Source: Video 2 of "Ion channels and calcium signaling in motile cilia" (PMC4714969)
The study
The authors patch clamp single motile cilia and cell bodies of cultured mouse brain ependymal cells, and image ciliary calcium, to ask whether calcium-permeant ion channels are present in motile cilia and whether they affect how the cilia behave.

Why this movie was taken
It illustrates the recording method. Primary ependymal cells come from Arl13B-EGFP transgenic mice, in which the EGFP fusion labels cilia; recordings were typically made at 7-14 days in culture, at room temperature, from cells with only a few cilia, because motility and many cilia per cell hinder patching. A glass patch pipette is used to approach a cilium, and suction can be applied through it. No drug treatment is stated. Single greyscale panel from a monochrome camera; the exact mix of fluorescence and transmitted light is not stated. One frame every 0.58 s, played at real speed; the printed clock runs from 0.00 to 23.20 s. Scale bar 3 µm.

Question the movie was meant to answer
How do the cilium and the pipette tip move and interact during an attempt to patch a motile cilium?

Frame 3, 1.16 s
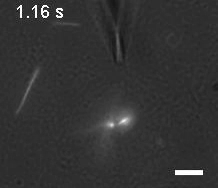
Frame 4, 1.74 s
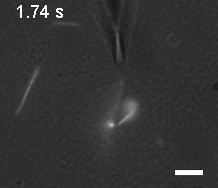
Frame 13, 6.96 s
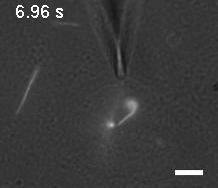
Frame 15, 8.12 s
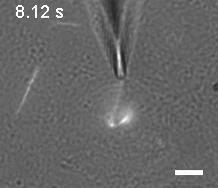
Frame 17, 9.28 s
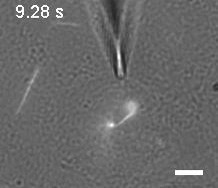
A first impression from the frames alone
A probable third cilium keeps the same strobed rhythm before and after its neighbour is captured. Seen: the streak is clear at frames 3, 7, 16 and 20, and again at about 28-29, 32-33 and 36-37. The first cilium is held from frame 25, so it cannot make the later streaks. Inference: all these frames fit one recurrence of about 4.1-4.2 frames (about 2.4 s), with no obvious phase jump at capture. That matches the first cilium's own recurrence before capture, when streak and rearward fan appeared close together. Two neighbouring cilia may therefore have shared one rhythm, and the free one kept time after the other was tethered. This suggests its timing does not need its neighbour's motion. The notes treated the streak only as an on-off flicker and did not extract a rhythm.

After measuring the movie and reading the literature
Extra moving cilium seen; its shared rhythm untested
After a pipette catches one beating cilium of a mouse brain cell, a faint extra cilium still flickers beside it, but the movie is too slow, and the earlier flicker too mixed with the caught cilium's own sweep, to show that the two ever kept the same time.

Three tests that the claim needs are missing or negative. The true beat frequency cannot be read from frames 0.58 s apart; the third cilium's signal before capture could not be isolated; and the rhythm after capture is not significant against shuffled data (p 0.06-0.125).

What is seen is narrower. In one cell, the first cilium is caught at frame 25 and becomes a straight shaft. Its bright basal spot and downward fan disappear, but a faint sideways streak still comes and goes at its foot in 3 full events (7 of 17 frames above threshold, against 0 of 17 in each of four control regions). It does not follow the partner's brightness. I infer a dim extra cilium, on the same or an adjoining cell, that still moves.

Before capture the sideways signal recurs every 4.36 frames, close to the first cilium's fan (4.32) and tip (4.38), and the fan is also present in 13 of 15 streak frames. A cilium swinging from up to down would smear through the side, so much of this match may be one object measured twice. The streaks also lie about 0.65 µm lower before than after capture, though the base itself moved about 0.2 µm. Against this reading, frames 6 and 19 have a sideways signal while the fan is low, and frame 3 shows a separate line, so the third cilium may have contributed earlier.

The first reader saw no phase jump. My fit preferred a jump of about -0.2 cycle, but false breaks placed where nothing was caught gave jumps as large, and poorer continuity still for the fan. The phase comparison therefore says nothing either way. The next event, due near frame 40, is missing from 38-40, which counts against strict timekeeping.

The apparent 2.4 s rhythm is stroboscopic. Ependymal cilia in this study beat at 5.75-18.5 Hz, so the first cilium's apparent rate fits several true rates, and equal apparent periods do not prove equal frequencies. In the one visible pair, first cilium and partner had different apparent periods (4.3 and 2.82 frames), so those two were not locked one to one; I claim this for that pair only.

All eight figure files of the paper were opened, and none shows this point. The nearest opened work, in Chlamydomonas, already shows a flagellum beating on without its neighbour. The other two movies cannot test it. High-speed imaging with a basal marker would decide.

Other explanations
1. First reader's: third cilium shared the rhythm and kept it. For: period intervals overlap; no jump is needed if the period is about 4.2, and sham breaks make the fitted jump uninformative. Against: different place, p 0.06-0.125, missed event near 40. About 10%.
2. Third cilium contributed much of the early streak, with only an accidental match of apparent period. For: frames 3, 6, 19. Against: 13 of 15 streak frames also carry the fan. About 20%; by inference an unrelated apparent frequency falls in the post-capture interval about 8% of the time.
3. Capture altered the third cilium's timing. For: lapse at 38-40 and a fitted -0.2 cycle. Against: sham breaks do as much; no clean baseline. About 5%, untested.
4. Partner halo or reflection. Against: no correlation, streak present in 28, 33 and 36 when the partner is not at its brightest. Under 3%.
5. Drift or scaling. Background changes in frames 13-19, streaks occur outside it; the static cilium moves under 0.5 px. Under 2%.

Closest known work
Nearest: PMC3973360 (opened in passages). In Chlamydomonas held by a pipette, one flagellum is removed and the other keeps beating with its own frequency. Same: a flagellum's beat without its neighbour. Differs: alga, removal not tethering, high-speed imaging. What is left as new here: only that a faint structure beside one tethered mouse ependymal cilium keeps moving, in one cell; no timing result.
PMC4113993 (opened): flagella of two separate Volvox cells lock through the fluid when close and have distinct frequencies apart.
PMC11098555 (opened, search words not found): abstract only used.
PMC7790191 (not opened; abstract): ependymal cilia align to flow, not phase.
Searches returned no paper on timing a neighbour while one ependymal cilium is held.

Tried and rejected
My own phase argument: withdrawn after sham breaks gave equal or larger offsets. NMF separation: no third-cilium component. Video 1 as a repeat: 4-frame component in the static region. Conversion to hertz: first cilium's apparent rate fits about 4.8, 5.6, 6.5, 7.3, 8.2, 9.0 Hz and others. Partner as a steady reference: its own fitted period shifts from 2.82 to 2.69.

